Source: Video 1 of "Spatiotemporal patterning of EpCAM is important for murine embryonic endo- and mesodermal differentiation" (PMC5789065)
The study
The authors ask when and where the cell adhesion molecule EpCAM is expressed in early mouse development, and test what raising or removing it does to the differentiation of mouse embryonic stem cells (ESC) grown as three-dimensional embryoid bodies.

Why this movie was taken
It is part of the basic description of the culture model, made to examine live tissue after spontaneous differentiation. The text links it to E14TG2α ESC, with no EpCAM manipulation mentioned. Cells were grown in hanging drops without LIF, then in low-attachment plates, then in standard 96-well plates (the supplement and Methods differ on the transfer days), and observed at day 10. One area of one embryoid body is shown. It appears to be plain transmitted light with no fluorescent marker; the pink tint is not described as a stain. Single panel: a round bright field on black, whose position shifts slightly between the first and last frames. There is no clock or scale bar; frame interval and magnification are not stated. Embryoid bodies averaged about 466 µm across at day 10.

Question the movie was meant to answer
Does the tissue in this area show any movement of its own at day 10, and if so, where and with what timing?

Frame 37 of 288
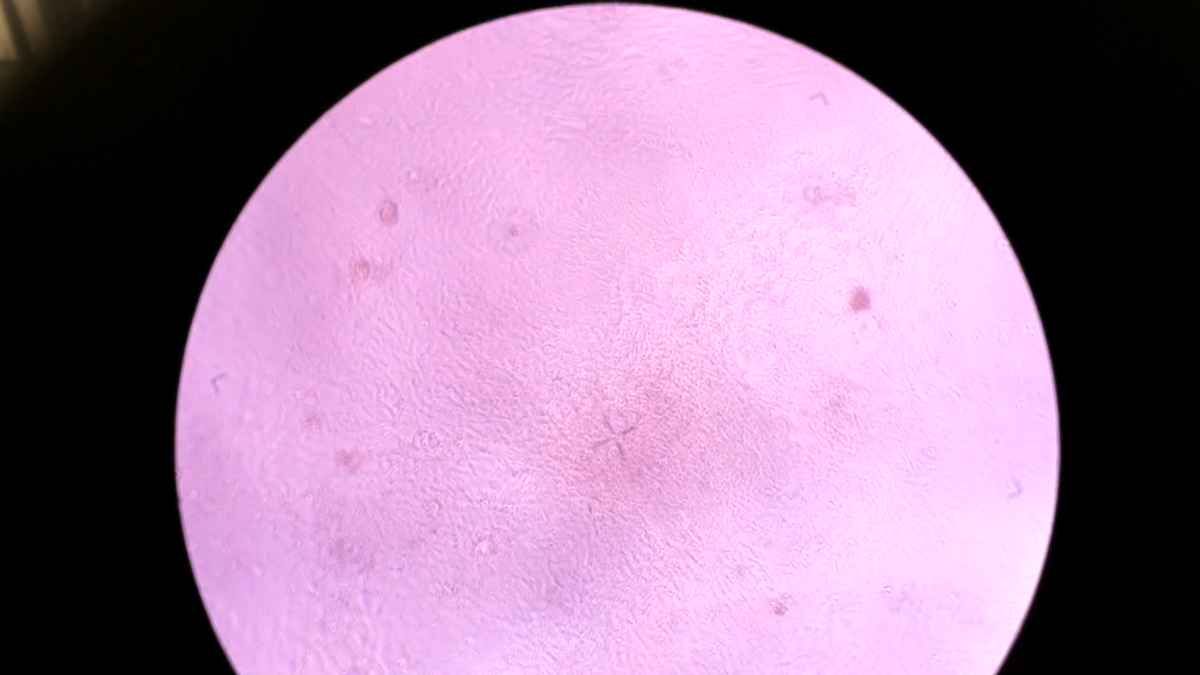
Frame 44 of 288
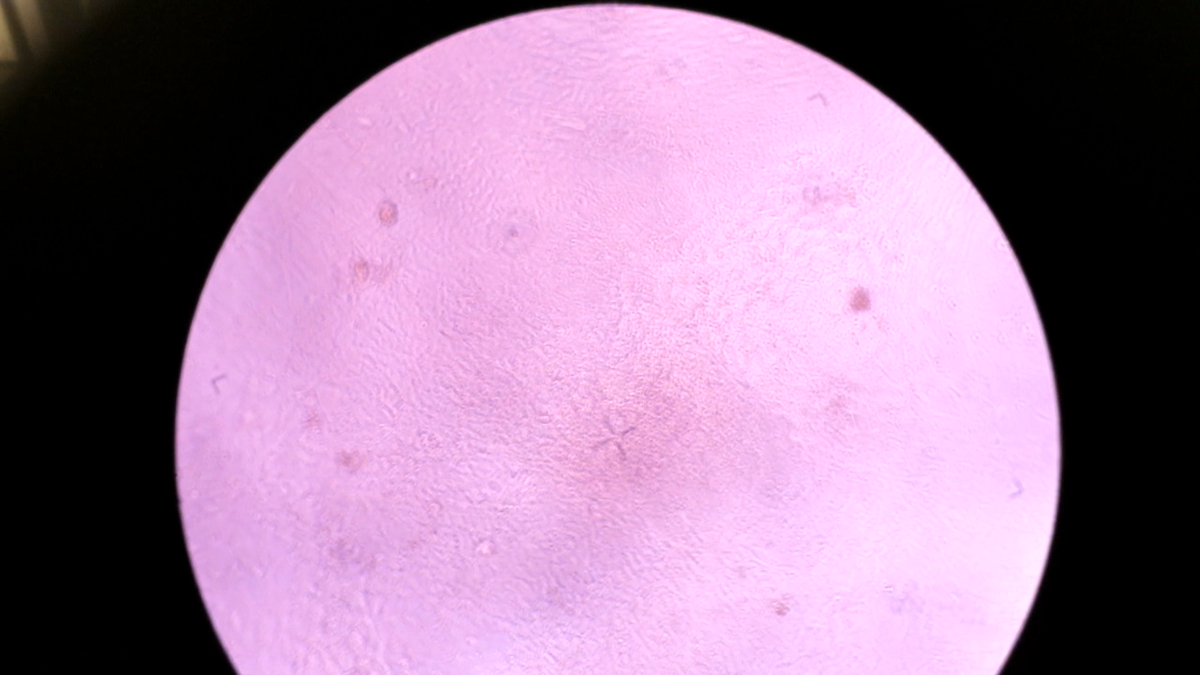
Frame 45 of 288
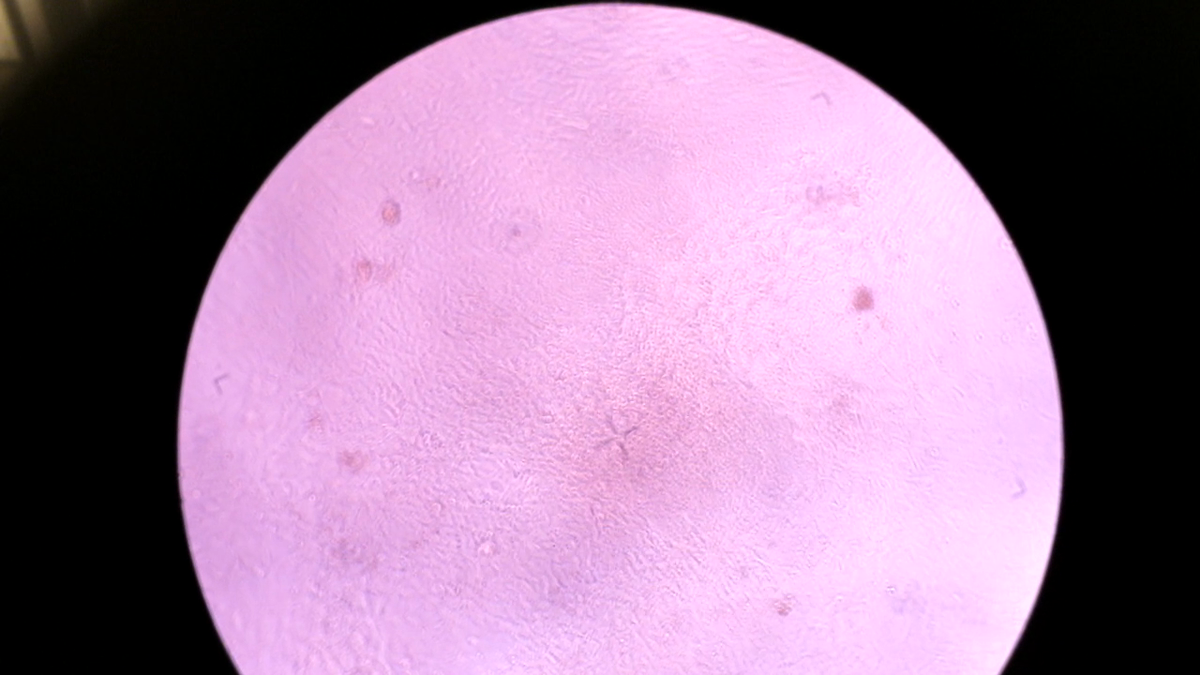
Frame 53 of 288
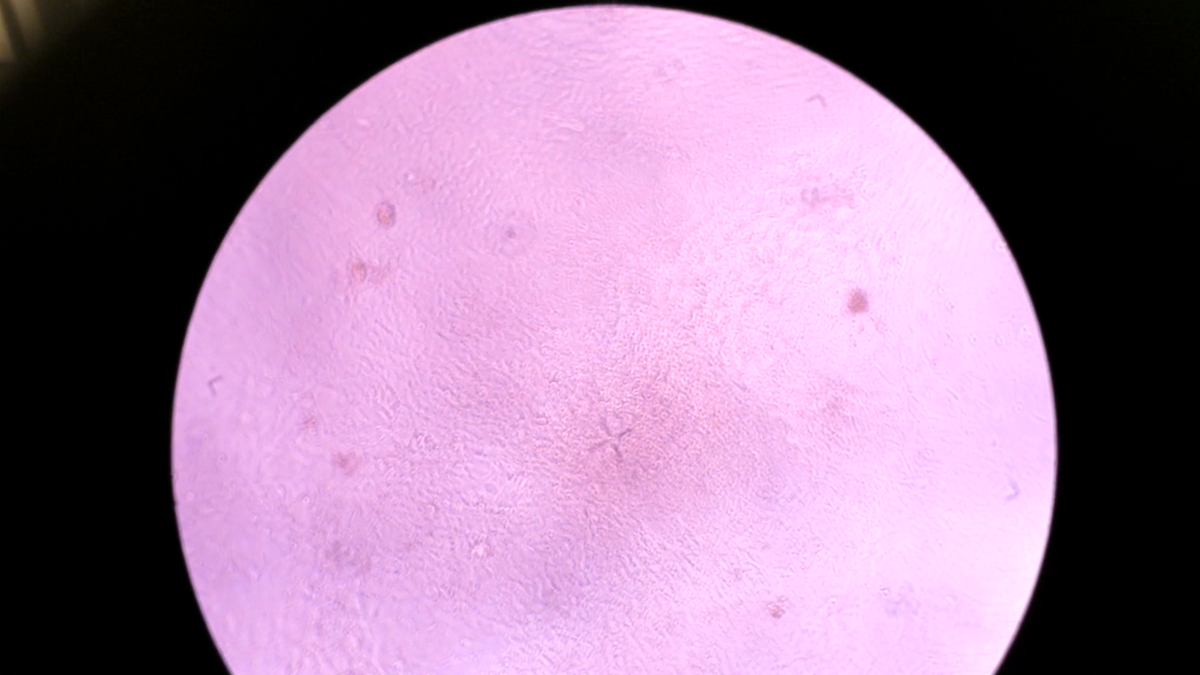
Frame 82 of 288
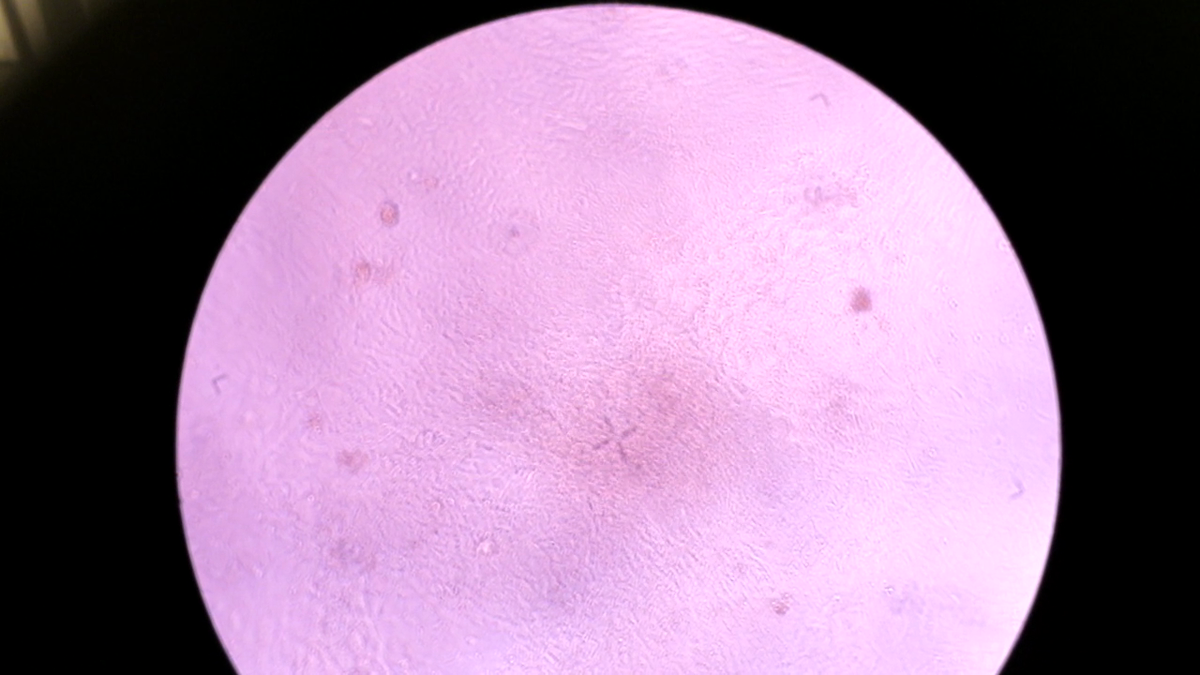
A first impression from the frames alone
The far flank peaks about three frames after the centre in every beat, while the centre is already relaxing. Seen: the centre peaks near 7, 32, 82, 180, 230, 254 and 279, and the flank near 10, 35, 84-85, 183, 233, 257 and 282, with similar lags in the other beats. The lag is about one eighth of the 24.7-frame cycle and longer than the two frames the centre needs to shorten. It neither grows nor drops a beat. Known: coupled cardiac tissue normally conducts much faster than a beat lasts, although immature or sparsely coupled tissue can conduct slowly. Inference: a constant 1:1 lag argues against an independent flank oscillator. It leaves slow or winding conduction, slower contraction kinetics, or a flank stretched by the centre that shortens as the load is released. The background does not predict such an order.

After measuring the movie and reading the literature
A late-beating edge is stretched, then contracts
In one beating area of a ball of mouse stem cells, each of 12 recorded beats sweeps across the tissue, so the far edge is first stretched along the line of pull and reaches full shortening two to four video frames after the centre, while the centre is already relaxing.

What cannot be tested comes first: this movie holds no voltage or calcium signal, no drug test, no frame rate and no scale. That the delay below is electrical conduction is therefore inference, and it applies to one area of one embryoid body.

What is seen is that the beating area contracts in sequence. In boxes corrected for camera shift, the far flank is darkest 2.58 +/- 0.14 frames after the centre in 12 of 12 beats, with no growth of the lag. Because darkening could be tissue sliding through a box, I tracked the tissue against 161 static patches and computed local strain, then repeated this from a different reference frame for all beats. The flank is later than the centre in 12 of 12 beats at onset (0.25-1.25 frames), half rise (1.0-1.75) and peak (2.0-3.75), and it shortens in area by about 14%, nearly as much as the centre. Tissue just outside stretches and returns with at most 0.5% shortening, so recoil alone does not explain the flank.

Along the line from the earliest core, the flank is stretched before it shortens in 12 of 12 beats, by 2-5%, and the earliest core is stretched late in 12 of 12, by 1.6-2.8%. The earliest site is the upper core, not the centre, and timing is graded. The X at the centre is not tissue and was excluded.

In an idealised elastic sheet, later activation gives such pre-stretch, whereas slower kinetics with a shared onset gives essentially none. Against a pure delay, the onset lag is short and grows towards the peak, which delay alone does not reproduce and slow kinetics does; one standing pattern also holds 88% of the displacement variance. Areal pre-stretch is only about 1%. I therefore hold that later activation is needed (0.8), and that a slower or loaded rise probably adds to it.

The paper uses the movie only to show that contraction occurs and otherwise plots percent contracting bodies. The nearest opened paper, PMC7511828, shows contraction and relaxation waves with possible passive stretch in human cell sheets. Slow conduction in mouse stem-cell cardiomyocytes (PMC4585316) and early shortening with rebound stretch in delayed hearts (PMC10716988) are also known. What is left as new is the combined pattern in one mouse embryoid body: a new case of a known kind.

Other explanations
1. Slower flank kinetics with common onset, as the sole cause. For: lag grows from onset to peak, as in this model; onset lag is near the one-frame limit in some beats. Against: radial pre-stretch in 12/12 beats, which the model does not give, and stretch-only R2 0.56. Sole cause 0.12; contributor about 0.65. Nonlinear tissue or unequal strength with a shared onset was not modelled.
2. Passive flank that only recoils. For: it is stretched first. Against: it then shortens 14% in area; two regions just outside stretch and return with at most 0.5% shortening (12-beat mean). 0.03.
3. Independent flank pacemaker. Against: 12/12 beats at a fixed order, while intervals vary 24.0-25.5 frames. An entrained second pacemaker is not formally excluded. 0.02.
4. Optical, camera or compression artefact. Camera shift reached 17 px, but 161 static patches were the reference; static region strain at most 0.3% shortening, and the result survived a new reference frame and grid. Rolling shutter is below one frame (inference). 0.02.
5. Stretch-triggered activation of the flank. Order fits; not separable from electrical conduction here. About 0.07, counted inside later activation.

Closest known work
PMC7511828 (opened), nearest: human iPSC-cardiomyocyte sheets with motion vectors and field potentials; contraction starts at several sites, relaxation spreads from the centre, and passive stretch of the centre is suggested. Same: label-free motion, contraction and relaxation out of step. Differs: human flat sheets; in the passages read, no late region stretched and then shortening.
PMC4585316 (opened): mouse embryonic stem-cell cardiomyocyte strands conduct at 5.5 cm/s against 34.9 cm/s for primary cells. Same: slow conduction in this cell type. Differs: electrical, paced; no strain.
PMC10716988 (opened): early-activated heart wall shortens, then shows rebound stretch. Same signature as our early core. Differs: patients and a 0D model.
PMC10250274 (abstract only): early positive and late negative strain peaks compared with activation sequence in patients.
Left as new: the stretch-then-shorten flank with reciprocal core rebound in one mouse embryoid body. Ten searches of open titles and abstracts found no such report; older electrode-array work on embryoid bodies could be missed.

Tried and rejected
Raw displacement timing: mixed by mutual pulling in the core, replaced by material strain. Patches over the fixed X: false late peaks of 4.5-5.5 frames, excluded. First tracking run failed for memory, rerun; first fine tracking stopped near frame 253, so 12-beat tracking was added. An exact 3.0-frame peak lag in every beat did not survive retracking: 2.0-3.75. Principal-axis shortening misled, because the flank's early across-axis component peaks at tau 2.25. Lag against preceding beat interval: r -0.34 and -0.22 over 11 intervals, not informative. No frozen or duplicate frames (minimum difference 0.55). No physical speed claimed: gradients of 38-76 px/frame cannot be scaled. The elastic model is idealised and only separates signatures.

